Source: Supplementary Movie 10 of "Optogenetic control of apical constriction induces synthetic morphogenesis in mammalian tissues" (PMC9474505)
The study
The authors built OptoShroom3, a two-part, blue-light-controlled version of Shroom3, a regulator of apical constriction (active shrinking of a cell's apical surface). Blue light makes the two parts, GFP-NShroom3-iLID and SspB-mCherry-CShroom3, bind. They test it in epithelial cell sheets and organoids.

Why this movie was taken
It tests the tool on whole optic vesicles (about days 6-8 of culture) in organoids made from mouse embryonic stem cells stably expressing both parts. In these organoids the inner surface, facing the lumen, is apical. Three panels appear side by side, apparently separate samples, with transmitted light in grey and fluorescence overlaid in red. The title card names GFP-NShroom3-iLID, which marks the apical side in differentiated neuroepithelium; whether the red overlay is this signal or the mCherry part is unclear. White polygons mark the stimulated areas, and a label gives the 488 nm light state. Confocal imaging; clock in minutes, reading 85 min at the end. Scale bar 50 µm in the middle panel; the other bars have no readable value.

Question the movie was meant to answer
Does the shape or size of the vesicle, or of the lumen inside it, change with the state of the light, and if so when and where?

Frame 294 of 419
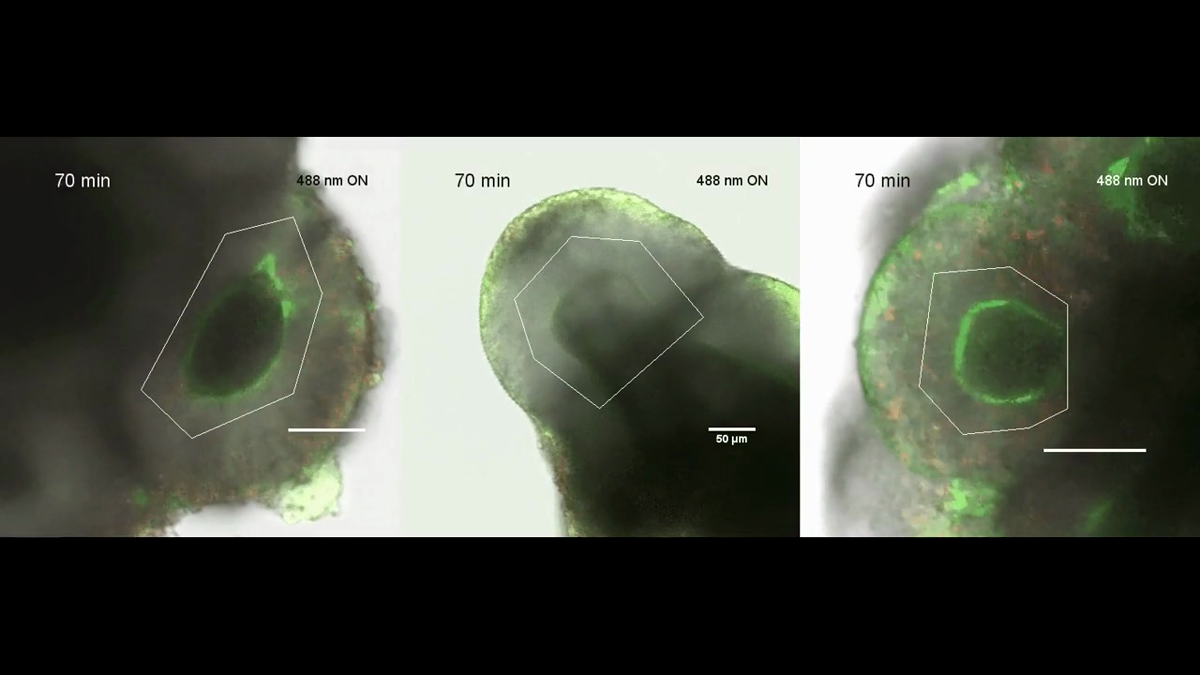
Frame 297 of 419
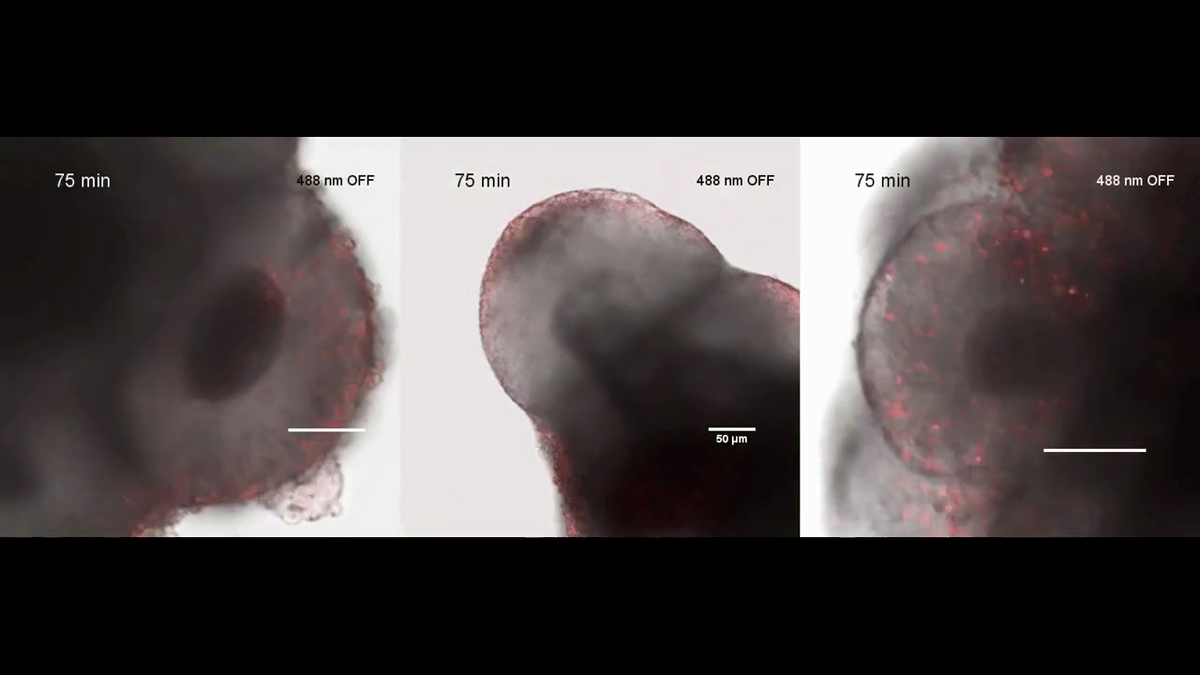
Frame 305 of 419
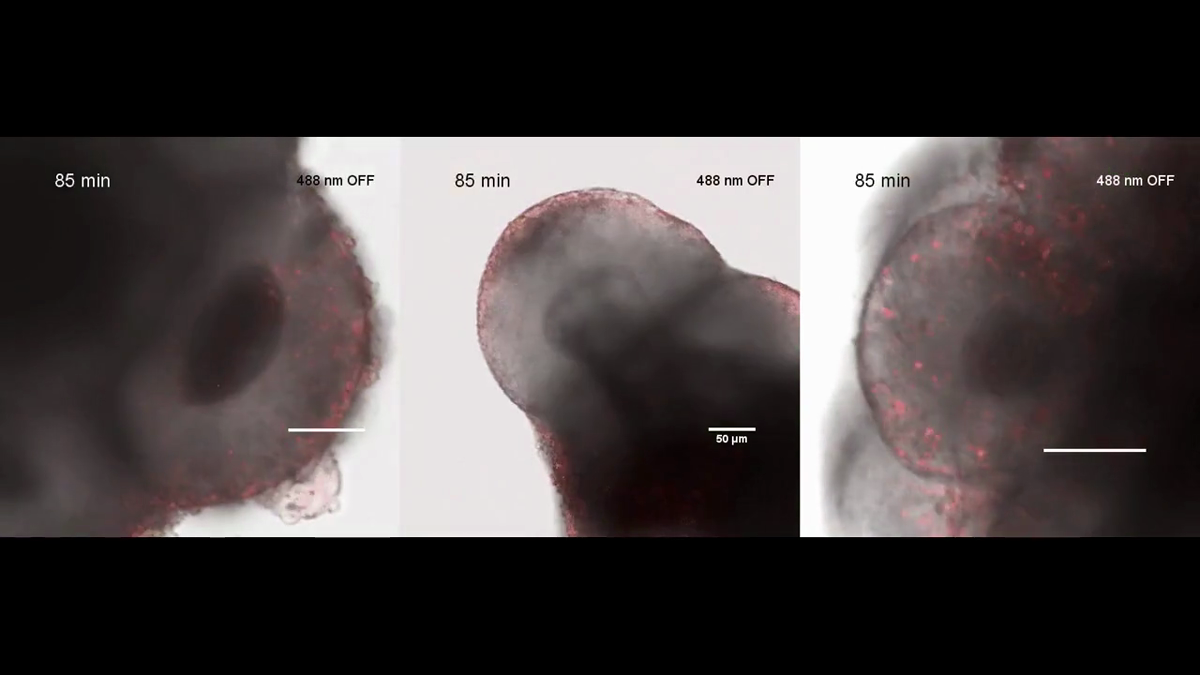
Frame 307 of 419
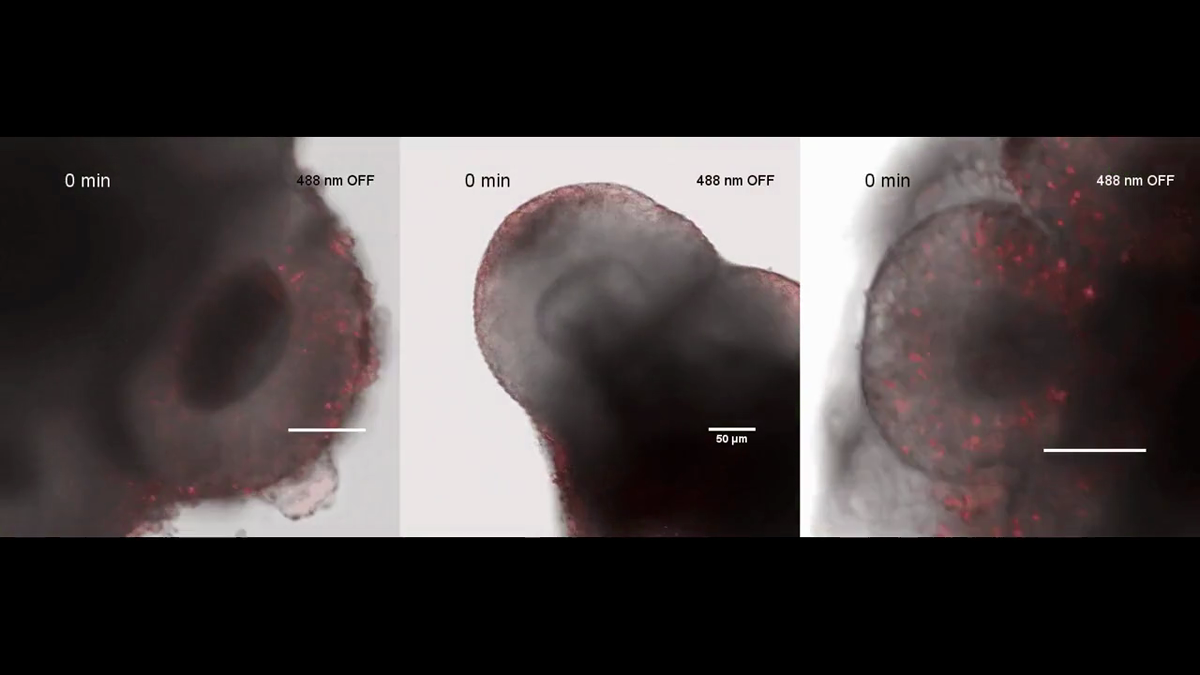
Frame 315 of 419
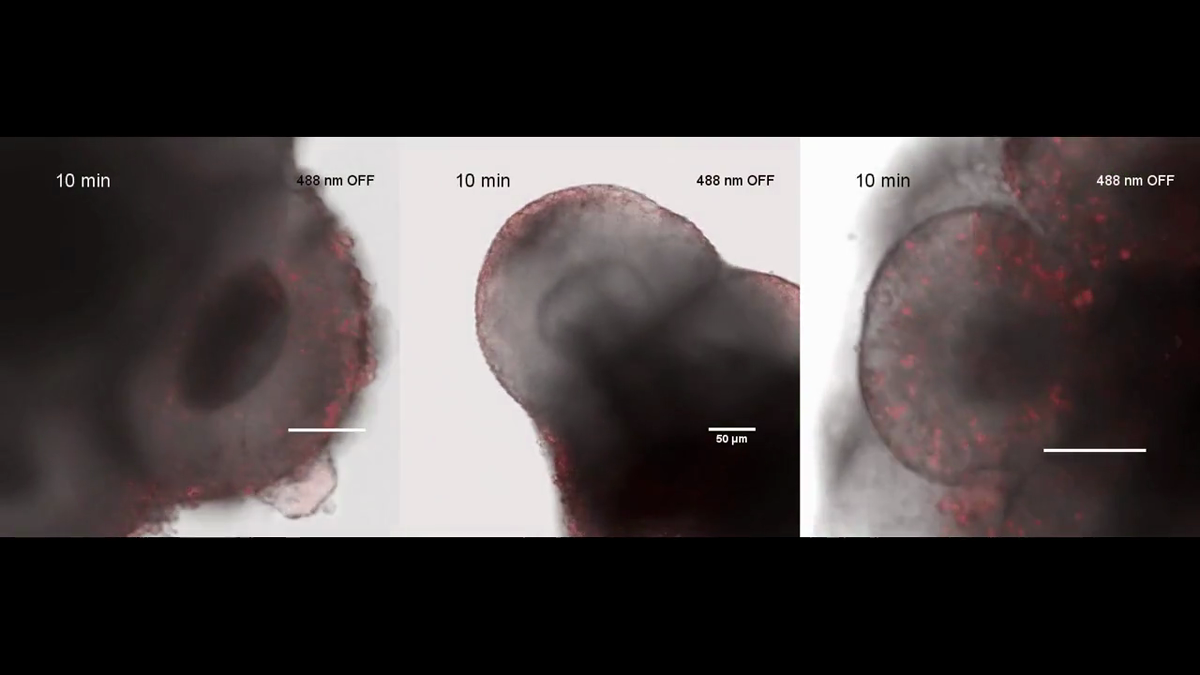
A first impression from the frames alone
The lumen recovers its shape before its size, suggesting two relaxation processes. In the frames, the first lumen shortens and rounds under light. In the dark it lengthens again, mostly between 75 and 80 min, while narrowing by about 5%. Its cross-section therefore does not grow and stays roughly 15% below the 0 min value. Lengthening at nearly constant area would be expected if apical tension falls within minutes and the elastic wall regains its elongated form around a fixed amount of fluid, with volume returning only later. The return to an oval also hints that the elongated form is stored in the tissue. The two timescales are inferred from one optical plane. A few percent of narrowing already occurs before light, so slow drift may account for part of the deficit.

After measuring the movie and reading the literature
Lumen regains oval form while staying small
In one of three light-squeezed mouse eye-vesicle organoids, the inner cavity lengthened and narrowed within about ten minutes of darkness at almost constant cross-section, regaining its oval form while staying about 12% smaller in section.

The two-process idea cannot be tested here: recording stops 10-15 min after the light, there is one optical plane, and the slow return of size is never seen. What can be seen is narrower, in 1 of 3 vesicles.

When the light goes off, the cavity of the first vesicle does not simply re-inflate. It stretches along its long axis and narrows across it. From 75 to 80 min length rises 5.3%, width falls 4.6% and the section changes by 0.6%; all 48 contour settings agree on longer and narrower. The aspect ratio climbs from 1.62 to 1.84, against 1.78 just before light. The final oval is 11.6% smaller in area than at 10 min. One cruder measure on two axes gives a 6.5% area gain, so "constant" means within a few percent.

It is not an obvious imaging fault. The aspect step is about six times the drift per interval before light and then nearly stops, and the puncta in the wall are as stable from 75 to 80 min as from 0 to 5 min. The lasting size deficit is less secure: the lumen already loses 2.7% of its area in the dark before light (up to 5% by another contour), and the puncta pattern matches poorly between 10 and 75 min.

The simplest biology is recoil. The tool lets go in under two minutes in these vesicles, and MDCK surfaces move outward straight after light-off. A springy wall around fluid that changes slowly would behave this way. That is inference. Against a strictly fixed volume, length x width² falls about 5% in the dark, unless the unseen third axis widens. One green contour also suggests some of the oval returned before light-off, though I do not trust its threshold.

The other two vesicles do not repeat it. Panel 2's wall creeps outward (mean radius 39.6 to 43.3 px); panel 3 moves out by 3.5 px on its left, with mixed height results. Their far sides are hidden. One unfinished viscoelastic return would fit these as well. Movies 9, 11 and 12 show no whole lumen.

The paper reports shrinkage and unlit controls, not lumen recovery. The nearest other paper I opened shows light-driven recoil over minutes in fibroblast microtissues, without a lumen. What is left as new is a single-vesicle lead: form returning ahead of size. Three-dimensional imaging for an hour after light-off, with unlit vesicles, would settle it.

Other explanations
1. One viscoelastic return, unfinished, in an anisotropic or one-sidedly attached wall (about 28%). FOR: panel 2 mean wall radius 39.6->41.9->43.3 px (55.8 at 10 min); panel 3 left edge 970.5->969.5->967 px and, in red, height 83->83.5->85.5 px. In blue panel 3 height does not grow (79->77.5), so that panel is equivocal. AGAINST: does not by itself predict narrowing in panel 1.
2. Drift, fluid loss or plane change as the main cause of the size deficit (about 15%; likely a contributor). FOR: area -2.7% in the 10 dark minutes before light, up to -5% by gradient; weak 10->75 pattern match. AGAINST: 17 unlit vesicles in Fig. 5g average about zero diameter change, though they scatter about ±5 µm.
3. Tilt, rotation or focus shift fakes the lengthening (about 5%). AGAINST: puncta stable 75->85, both ends move outward, axis angle stable within about 2 degrees.
4. Segmentation artefact (about 2%): 48 of 48 settings agree on sign.

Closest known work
PMC9474505 (source, opened): same vesicles, shrinkage, fast release of the tool, reversible constriction in MDCK on glass; no lumen recovery.
PMC9911700 (nearest other paper, opened): light-driven RhoA contraction in fibroblast-collagen microtissues returns over minutes and is fitted with a spread of relaxation times; the delay is argued not to be poroelastic. Differs: no epithelium, no lumen, full return.
PMC12238380 (opened by keyword): lumen number and fusion; no light-off recoil found.
PMC8896829, PMC12807866 (abstracts only): relaxation of constricted Drosophila mesoderm; lumen pressure and shape in organoids.
Left as new: one closed vesicle that lengthens and narrows in the dark at nearly constant section. Eight searches found no such report; title-and-abstract only.

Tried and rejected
Unconstrained edge tracing locked on to shading and the white polygon. Blue and luma gradient contours failed before light; red worked, and bounded half-maximum contours work in all channels. Light-on versus light-off comparison rejected: contrast differs. 
Evidence against me from the light period: the green contour gives aspect 1.76->1.65 (15->30 min) but back to 1.73 by 70 min, still in the light, as width falls 79->74 px; this would mean part of the oval returned before light-off. The red contour stays near 1.56 at 70 min but has a notch error. The brightening apical ring shifts the green threshold, so neither is trusted. Registration over fixed overlays gave false zero shifts, replaced in a check. Checks returned nothing.

